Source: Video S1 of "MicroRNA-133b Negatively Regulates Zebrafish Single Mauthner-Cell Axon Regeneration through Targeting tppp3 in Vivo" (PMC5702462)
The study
The authors electroporate plasmids into single Mauthner cells (large hindbrain neurons with a long axon into the spinal cord) of living zebrafish larvae, to test how the microRNA miR-133b affects axon regrowth after laser cutting. They also film mitochondria in these axons.

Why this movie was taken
It is the control for the mitochondria experiment. The cell was electroporated at 4 days post fertilization with mito-EGFP (labels mitochondria) and mCherry (labels the cell), without added miR-133b. The anaesthetised larva was filmed at 6 days by confocal microscopy (60x water lens), near the site above the cloacal pore; no axon cutting is described for this recording. Side view, anterior left, dorsal up. The frames are a single greyscale panel, probably the mito-EGFP channel, but this is not stated. Stated timing: 100 frames, 1.5 s apart, about 2.5 min; this file has 98 frames. No clock or scale bar; the methods give the imaged axon length as ~43 "mm", probably µm. The bright object above the axon is not identified.

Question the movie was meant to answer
Do mitochondria move along the control axon, and if so how many, in which direction and how fast?

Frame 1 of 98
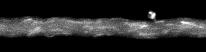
The Mauthner axon is a thick cable running tailward from a hindbrain cell body. It carries the command for the escape turn, and its mitochondria supply ATP for ion pumping and transport and buffer calcium far from the soma. In axons generally, microtubules point their plus ends away from the soma, so kinesin-1 carries mitochondria outward (here toward the tail) and dynein brings them back. In other axons most mitochondria are parked at any moment, held by anchors such as syntaphilin. This uncut axon, without added miR-133b, sets the baseline for how many mitochondria move, which way and how fast.

Here the axon is continuous and fairly even in width, with no beading or breaks that would suggest degeneration. If the signal is mito-EGFP, the brighter streaks, mostly elongated along the axon, are probably single mitochondria or small clusters. They lie unevenly, some close to the axon's dorsal and ventral edges. The haze between them may be out-of-focus mitochondria or unimported reporter, and will make weaker organelles hard to follow. The bright body just dorsal to the axon could be a branch tip or cell debris; its identity is unknown. One frame cannot separate parked from travelling mitochondria.

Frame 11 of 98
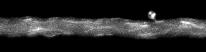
The control axon is already carrying mitochondria in both directions while its brightest ones stay parked. The long tailward streak, the pair beneath the bright body and the oblique anterior streak hold their positions over these 15 s, probably tethered where they can supply ATP and buffer calcium locally, though no anchor is visible.

In the anterior stretch, at least one mitochondrion, probably two side by side, travels tailward from the limit of the view to the oblique streak. It covers about 8 µm (if the view spans 43 µm), or roughly 0.55 µm/s, as expected for kinesin-driven transport. Uncut Mauthner axons near this site average 0.48 µm/s outward (PMC5258718). The continuous advance makes a parked organelle reorienting unlikely. The streak brightens because the travellers overlap it.

Fainter organelles also move tailward, one along the dorsal edge and one near the tailward end of the ventral edge, at about 0.4-0.5 µm/s. Against this traffic, another enters from the tail side and moves headward along the dorsal edge, past the long tailward streak, by about 3 µm in its first 7.5 s, as if carried by dynein.

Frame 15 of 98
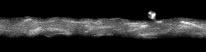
The tailward pair passes the parked oblique mitochondrion rather than stopping beside it, so tracks for outward traffic stay open past tethered organelles. The horizontal brightening on the oblique streak slides off its tailward end, advancing about 3 µm in 6 s (assuming a 43 µm view), or roughly 0.55 µm/s. A second, more ventral signal runs just ahead of it, more slowly. That is why the patch seems to spread as well as shift: two mitochondria are probably travelling close together and bunching up.

At the same time the headward mover speeds up. It runs about 5 µm along the dorsal edge in these 6 s, near 0.9 µm/s, and arrives at the short mitochondrion beside the bright body. Its direction is opposite to the pair's, which fits dynein. A faint organelle on the dorsal edge farther headward keeps moving tailward.

The other bright mitochondria, beneath the bright body and near the tailward end, stay in place. The axon therefore carries two-way traffic among conspicuous organelles that are mostly parked.

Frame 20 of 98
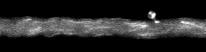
A headward-moving mitochondrion passes the bright body, and the short resident mitochondrion there changes shape as it does so. The resident shortens from about 2 to 1 µm (assuming a 43 µm view) toward its headward end and brightens into a compact spot. A thin band emerges on its headward side and continues about 3 µm toward the head in 4.5 s, roughly 0.65 µm/s. The simplest reading is a dynein-driven organelle sliding past or briefly touching a held one. Contact or fusion is not resolved, and tilting could also compact the resident.

The tailward pair reaches the ventral edge and slows there, bunching into a bright spot for about 3 s. It then draws out and sets off again along that edge, so this is a pause rather than a stop. Brief detachment of motors or crowding by a neighbour could cause it. The faint mover on the dorsal edge keeps advancing tailward as well.

The other prominent mitochondria remain parked.

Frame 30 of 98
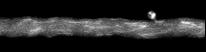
Tailward and headward mitochondria now cross in the middle of the axon, so the earlier tailward movers are not lost. One follows the ventral edge for about 8 µm in 15 s (assuming a 43 µm view), again near 0.55 µm/s. A second, probably its earlier partner, separates to mid-axon and keeps pace. The headward mover comes the other way, covering about 4 µm in 10 s, and meets them in mid-axon, where a bright spot forms for 3 to 4 s. Overlap, a pause or brief contact would all explain that spot.

A fainter mitochondrion travels tailward along the dorsal edge and reaches the bright body at the end of the interval. Just then, the resident mitochondrion there stretches tailward again from a compact spot to a thin streak of about its former length. The organelle has not left: its signal is redistributed along the edge. The match in timing, after a headward passer preceded its shortening, suggests that passing mitochondria may tug or push it, though tilting remains possible.

The oblique anterior, tailward and bright-body mitochondria stay parked.

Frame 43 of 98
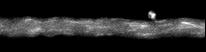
Two mitochondria travel tailward beneath the bright body while a third probably completes a headward run, so the axon stays busy although its prominent organelles are parked. The bright spot midway along the axon vanishes because it moves on. A leading organelle advances along the ventral half to beyond the bright body, and a trailing one follows slightly more dorsally. Each travels at about 0.5-0.6 µm/s (assuming a 43 µm view), slipping past the parked group without stopping in it.

The headward mover is faint but can be followed from mid-axon to the oblique anterior streak, about 12 µm in 14 s, or near 0.9 µm/s. If it is the one that entered from the tail side, it has crossed most of the view. Its arrival coincides with the oblique streak becoming compact and bright for several seconds, so that change is probably overlap or docking rather than flexing alone. The oblique streak then broadens again as signal shifts headward from it.

The resident mitochondrion beside the bright body keeps its restored, stretched form, and the long tailward streak stays parked.

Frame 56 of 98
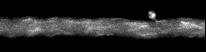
Mitochondrial traffic continues in both directions through the control axon. The two tailward travellers reach the long tailward streak in the first few seconds, and bright signal then lingers there at the dorsal side. Their overlap with the parked mitochondrion probably explains why that streak breaks up and partly re-forms; fission or fusion cannot be inferred. A new, faint organelle starts tailward in the ventral half of the anterior axon, covering about 6 µm in 12 s, or 0.5 µm/s (assuming a 43 µm view).

The headward mover that paused at the oblique streak leaves it early in the interval and nears the anterior limit. At the end, another mitochondrion starts headward from the tailward end. It could be a new arrival or one of the recent travellers turning back, since their signals overlap there.

The oblique streak, the group beneath the bright body and the resident beside it stay in place. Averaged over many frames, a thin thread joins the resident's headward end to the bright body, as expected if the body sits on a short collateral. In zebrafish, Mauthner axons send such collaterals to spinal neurons.

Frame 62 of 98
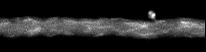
Three mitochondria are now clearly moving, two tailward and one headward, and a fourth enters. The headward one leaves the tailward end and runs along the dorsal side for about 7 µm in 9 s (assuming a 43 µm view), near 0.8 µm/s. It passes the resident mitochondrion and ends beneath the bright body, and the resident keeps its stretched form, so passing traffic does not always disturb it. In the opposite direction, a tailward organelle covers about 5 µm along the ventral half, near 0.6 µm/s, and brightens as it reaches a parked ventral streak.

At the anterior limit, a dim mitochondrion creeps in along the dorsal edge at only about 0.3 µm/s. In the last 3 s a much brighter one enters behind it, slightly deeper, and its front advances about 1 µm in the final step. Outward movers would be carried by kinesin and the headward one by dynein, though the motors are not seen.

The oblique, bright-body and tailward mitochondria stay parked.

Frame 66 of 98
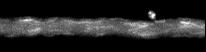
The bright mitochondrion that has just entered keeps travelling tailward and catches up with the slower one on the dorsal edge. Its centre advances about 4 µm in 6 s (assuming a 43 µm view), roughly 0.7 µm/s, and its front and rear both move, so it is not a resident straightening or rising into focus. From the catch-up point the two can no longer be told apart. They may be sharing a track, or the faster one may be overlapping the other along the dorsal edge. The long streak above the oblique mitochondrion is this traveller lying over a fainter resident.

Farther tailward, the headward mover slows almost to a stop beneath the bright body and becomes compact, while the ventral tailward mover continues for about 4 µm, also near 0.7 µm/s. One direction of traffic can therefore pause while the other proceeds, as expected if they use different motors and tracks.

The oblique, mid-axon and tailward mitochondria remain parked.

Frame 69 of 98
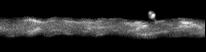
The bright tailward mitochondrion keeps travelling along the dorsal edge but slows, from about 0.65 to 0.35 µm/s (assuming a 43 µm view). Its centre advances about 2 µm in 4.5 s. Its rear gains more ground than its front, so it shortens from about 3 to 2 µm and brightens. That would happen if the front met resistance while motors farther back kept working, though tilting could contribute. Because the rear vacates its former stretch, a resident coming into focus cannot explain the signal; a fainter resident stays on the same edge.

The headward mover resumes after its pause and edges past the parked group toward the head along the dorsal side. Below it, the ventral tailward organelle runs on at about 0.8 µm/s beneath the bright body. Part of its signal stays behind and spreads dorsally, suggesting that two organelles had been travelling together. A new dim one enters the anterior axon in the ventral half.

The oblique and tailward mitochondria stay parked, as does the one beside the bright body.

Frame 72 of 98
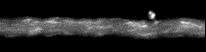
The bright tailward mitochondrion picks up speed again, so its slowing was brief. It slides along the dorsal edge and past the oblique mitochondrion, about 3.5 µm in 4.5 s (assuming a 43 µm view), or roughly 0.8 µm/s in even steps. It stretches to about 3.5 µm as it restarts, and its trailing end clears the stretch it occupied before. A faint signal stays behind on the edge, which fits a resident that the mover overlapped and then left.

It is one of several movers. Near the parked group beneath the bright body, signals on the dorsal side part in opposite directions: the headward mitochondrion continues toward the head, while another sets off tailward. The ventral tailward organelle advances a further 3 µm, and the dim entrant in the anterior axon follows behind.

As the dorsal tailward mover nears the bright body, the resident streak there shortens to a compact spot. It did the same when a headward mover arrived earlier, so a push or brief contact is plausible, though tilting could look alike.

The oblique and tailward mitochondria stay parked.

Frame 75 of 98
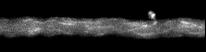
The bright tailward mitochondrion is in sustained transport, about 3 µm in 4.5 s (assuming a 43 µm view), or roughly 0.65 µm/s with no pause. It stays about 3 µm long while its rear clears the stretch behind it. It dips away from the dorsal edge, probably following a bend in its track, and a dimmer companion becomes visible beside it along that edge. The companion may be the slow mitochondrion it caught up with earlier.

More traffic passes around it. The headward mitochondrion stretches out along the dorsal side of mid-axon and speeds up toward the two. Another mitochondrion moves tailward to the bright body, the ventral one reaches the tailward end, and the dim anterior one keeps advancing. Steady runs in each direction suggest that one motor type is engaged at a time, as reconstituted adaptors allow (PMC10011603), although no motor is visible here.

Beside the bright body, the compact spot grows into an oblique streak that now points headward into the axon, as the tailward mover arrives there. The resident has swung or been drawn round its attachment.

The oblique and tailward mitochondria stay parked.

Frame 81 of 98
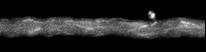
The bright tailward mitochondrion slows almost to a stop, then sets off again, while its companion leaves without it. Over the first 6 s its front gains only about 1.3 µm (assuming a 43 µm view) and its rear closes in, so it shortens from nearly 3 to 1.5 µm, brightens and tilts away from the dorsal edge. In the last 3 s its front draws out by about 3 µm toward mid-axon. Pulling from the front would fit kinesin-1, which in worm axons gathers at the leading end of outward-moving mitochondria (PMC10369933). What held the front is unknown.

The companion keeps to the dorsal edge and gains about 9 µm in 9 s. The headward mitochondrion comes the other way along the same edge, at about 1 µm/s, and the two cross without either turning back. The dorsal edge therefore carries opposite movers at once, probably on neighbouring microtubules.

Two other organelles advance tailward, one beyond the bright body along the dorsal edge and one in the anterior axon. The oblique and tailward mitochondria stay parked, and the streak beside the bright body holds its new headward orientation.

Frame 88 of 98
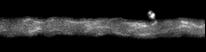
The bright tailward mitochondrion crosses from mid-axon to the ventral edge in a steady run, so it has probably changed microtubule tracks or followed an oblique one. It covers about 8 µm in 10.5 s (assuming a 43 µm view), or roughly 0.7 µm/s, without a pause, and keeps its stretched length of about 3 µm. Since entering it has covered about 24 µm in 40 s, averaging 0.6 µm/s with pauses included, and it has not reversed.

Its former companion also keeps moving, but by a different route: it drops from the dorsal edge to mid-axon and advances about 7 µm at a similar speed. Each organelle therefore seems to follow its own track. A third, dimmer mitochondrion follows them through mid-axon, and a fourth leaves the view at the tailward end.

The headward mitochondrion runs on to the anterior dorsal edge at about 1 µm/s, becoming faint, and then stops near the parked mitochondria there. It has crossed most of the view, over 30 µm, so the headward journey is as sustained as the outward ones.

The oblique and tailward mitochondria and the streak beside the bright body stay parked.

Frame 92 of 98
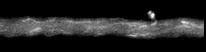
The bright tailward mitochondrion slows again along the ventral edge but keeps heading outward. Over the first 3 s its rear closes in faster than its front advances, so it shortens from about 3.3 to 1.7 µm and brightens (assuming a 43 µm view). It then creeps tailward at about 0.25 µm/s. It compacted in a similar way at its earlier slowdown, which fits a front held up while motors behind keep working, though tilting could contribute. In zebrafish sensory axons, mitochondria mostly resume their original direction after a pause (PMC6579510).

The slowdown is local to this organelle. Its former companion continues through mid-axon beneath the bright body at about 0.7 µm/s, and a third mitochondrion follows at a similar speed. Whatever slows the bright one is therefore on its own track or surface, not a general loss of transport.

It closes on a faint streak that stays put on the same edge, probably a parked mitochondrion; contact or fusion is not resolved. The oblique and tailward mitochondria stay parked. The streak beside the bright body still reaches the thread leading to that body, but nothing visibly enters it.

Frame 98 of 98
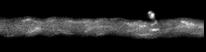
The bright tailward mitochondrion leaves the ventral edge and crosses back to mid-axon, ending beneath the bright body. Its front lifts dorsally first and the rest follows obliquely, as if pulled onto another track. It gains about 4.6 µm in 9 s (assuming a 43 µm view), or 0.5 µm/s, and shortens to about 2 µm at the end. The faint ventral streak stays behind, so the mover passed that parked mitochondrion without visible lasting fusion. Its former companion runs ahead almost to the tailward end, and another follows through mid-axon.

The oblique and tailward mitochondria, the group beneath the bright body and the streak beside it stay parked. Nothing enters the putative collateral.

Overall, this control axon carries at least eight tailward runs and two long headward ones, mostly averaging 0.45-0.7 µm/s, among conspicuous parked mitochondria. The brightest mover covers about 31 µm in 55 s. The outward bias agrees with uncut Mauthner axons near this site, where about three quarters of movers go outward (PMC5258718). Some runs may be different stretches of one organelle, or pairs read as one.

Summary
The Mauthner axon depends on motors to distribute mitochondria far from its cell body. In axons generally, kinesin carries them outward, dynein brings them back, and anchors hold many in place. If this is the mito-EGFP channel, this uncut control axon keeps its most conspicuous mitochondria parked throughout (0-146 s): the oblique anterior one, the group beneath the bright body and the long tailward one. Dimmer mitochondria stream past them in both directions.

From the start, a probable pair moves tailward, crosses the view and reaches the tailward streak by about 66 s. A headward mitochondrion enters at about 8 s, passes the bright body at 21-25 s and probably leaves anteriorly near 70 s. A second runs headward from about 80 to 128 s. The brightest mover enters at about 91 s, follows the dorsal edge, slows at about 114-118 s, crosses to the ventral edge, slows again near 135 s and returns to mid-axon by 146 s. Other tailward movers accompany it. The axon remains continuous, without beading.

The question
The movie answers this well for one axon. Mitochondria do move: at least eight runs are tailward, away from the cell body, and two are long headward ones. Tailward movers mostly average 0.45-0.7 µm/s; the brightest covers about 31 µm in 55 s, near 0.6 µm/s with pauses. Headward movers average about 0.6-0.8 µm/s, with stretches near 1 µm/s. Speeds assume a 43 µm view, since there is no scale bar. Most runs are visible only once the stationary signal is subtracted, so the count is a minimum and two could be pieces of one journey. The faintest headward stretch (frames 27-39) and the dorsal tailward run of frames 3-28 are the least secure. Published values for uncut Mauthner axons at this site are 0.48 µm/s outward and 0.56 µm/s headward, with about 74% of movers outward (PMC5258718), so this axon looks typical. The percentage of all mitochondria that move cannot be measured, because the parked ones overlap.

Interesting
First, the short mitochondrion beside the bright body reshapes as others pass. It shortens as a headward mover arrives (frames 14-18), stretches out again as a tailward one arrives (28-32), and shortens and swings to point headward as another comes (70-76). One headward passer left it unchanged (59-62). I am fairly sure of the shapes and timing, but less sure of a causal link; touch, brief fusion, or chance tilting could explain it. Photoactivating matrix dye in the resident would show whether contents are exchanged.

Second, the brightest mover shortens and brightens when it slows, then stretches as it restarts (frames 75-92), while neighbours keep moving. I am confident of the pattern, but not of the cause: its front may meet an obstacle while motors behind keep working, or it may tilt. Fast volumetric imaging with labelled microtubules could separate these. Opposite movers also cross on the dorsal edge (frames 78-80), which suggests closely spaced tracks.

Third, averaging many frames shows a thin thread between the bright body and the axon in every part of the movie, and another Mauthner axon from the same study carries similar stalked bodies. A short collateral with a mitochondrion at its base is therefore likely, with moderate confidence, because blur could help bridge so small a gap. Nothing is seen entering. The mCherry channel in three dimensions, with a presynaptic marker, would test it.

